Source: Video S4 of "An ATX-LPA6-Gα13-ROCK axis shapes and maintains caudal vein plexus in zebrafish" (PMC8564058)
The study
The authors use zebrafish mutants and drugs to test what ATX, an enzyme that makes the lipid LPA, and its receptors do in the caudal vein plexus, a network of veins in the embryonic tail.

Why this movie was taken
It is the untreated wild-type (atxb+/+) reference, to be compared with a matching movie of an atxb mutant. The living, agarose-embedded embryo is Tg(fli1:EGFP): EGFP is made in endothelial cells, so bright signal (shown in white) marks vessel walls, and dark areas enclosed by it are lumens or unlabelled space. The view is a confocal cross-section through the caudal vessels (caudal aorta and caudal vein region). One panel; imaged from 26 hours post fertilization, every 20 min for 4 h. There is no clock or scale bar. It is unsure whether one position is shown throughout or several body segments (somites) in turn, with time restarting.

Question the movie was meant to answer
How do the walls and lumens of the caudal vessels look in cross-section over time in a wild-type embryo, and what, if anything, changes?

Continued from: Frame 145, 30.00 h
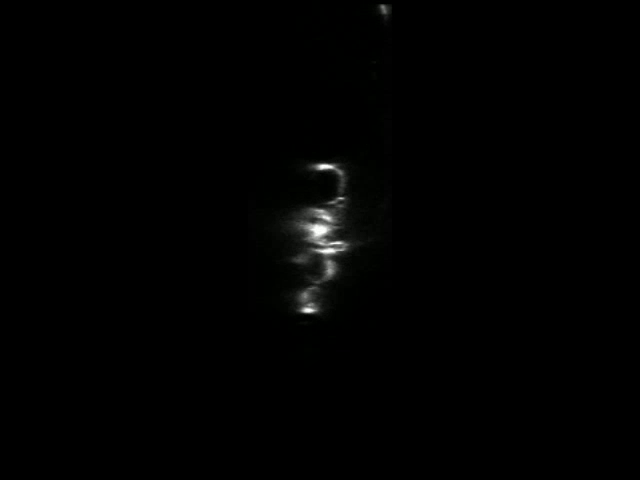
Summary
The caudal aorta carries blood tailward and the vein returns it, each lined by fli1:EGFP-positive endothelium. In other work, venous cells sprout ventrally at this age and build the caudal vein plexus (PMC7518251).

At 26.00 h the vein is mainly one large cavity containing an EGFP-positive body. By 26.86 h its lining surrounds a side pocket, and by 27.53 h a rounded ventral channel with a patchy roof. The pocket then repeatedly opens and narrows, and the channel is never lastingly sealed. At 30.00 h endothelium crowds the former upper cavity, above a partly outlined channel. Ventral endothelium appears early and later shows dim gaps, but its tip stays at almost the same level from 26.86 h on.

The probable aorta enlarges gradually. Its clear lumen at least doubles in height; its roof and floor move about 45% farther apart, and thinner walls account for the rest. Its visible side wall shifts outward.

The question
The movie answers it partly. It shows wild-type endothelium around a persistently open, enlarging probable aorta. The vein becomes less regular: one broad lumen at 26.00 h, a side pocket at 26.86 h, a bounded ventral channel at 27.53 h, then patchier walls and smaller spaces at 28.53 and 30.00 h. That trend fits plexus formation, but individual wall changes reverse. Such reversals need not be artefacts, because in other work folds inside these veins can form and smooth out again (PMC10706262). Overall signal falls by about a third, so some late patchiness may be imaging. Aorta and vein both lack a clear wall on the same side, which is probably poorly imaged rather than open.

The 25 distinct images fit either 10-minute spacing over 4 h or 20-minute spacing over 8 h, so rates are uncertain. Time does not visibly restart, and no intersegmental vessel enters the section, so large jumps between somites are unlikely; small drift remains possible. In what is probably the matching mutant film, the aorta also opens into a ring, but the vein becomes one large cavity without ventral endothelium. That fits a need for ATX in subdividing the vein, although this movie alone shows neither flow nor any effect of ATX.

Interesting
1. The aorta enlarges while the neighbouring venous space becomes subdivided. Flow or cell spreading could enlarge it as the vein remodels. The probable mutant's aorta also opens, so this may not need ATX. Confidence is high for the height difference and moderate for growth. Track one registered somite in three dimensions, with and without blocked heartbeat.

2. The side pocket keeps nearly the same lateral position despite its changing mouth, and a faint streak runs outward from it in most frames. It may be a side branch tethered to surrounding tissue, and the landmark favours one region. Confidence is low to moderate. Combine vessel, muscle-boundary and matrix labels, and use flow tracers to test whether the pocket is perfused.

3. The ventral endothelium shows dim gaps without any advance of its tip, at 28.86 h and again at 30.00 h. Lumen formation or cell rearrangement may precede further extension. Confidence is low, because the gaps could be sectioning. Use membrane and nuclear reporters with a blood tracer, then compare atxb mutants.

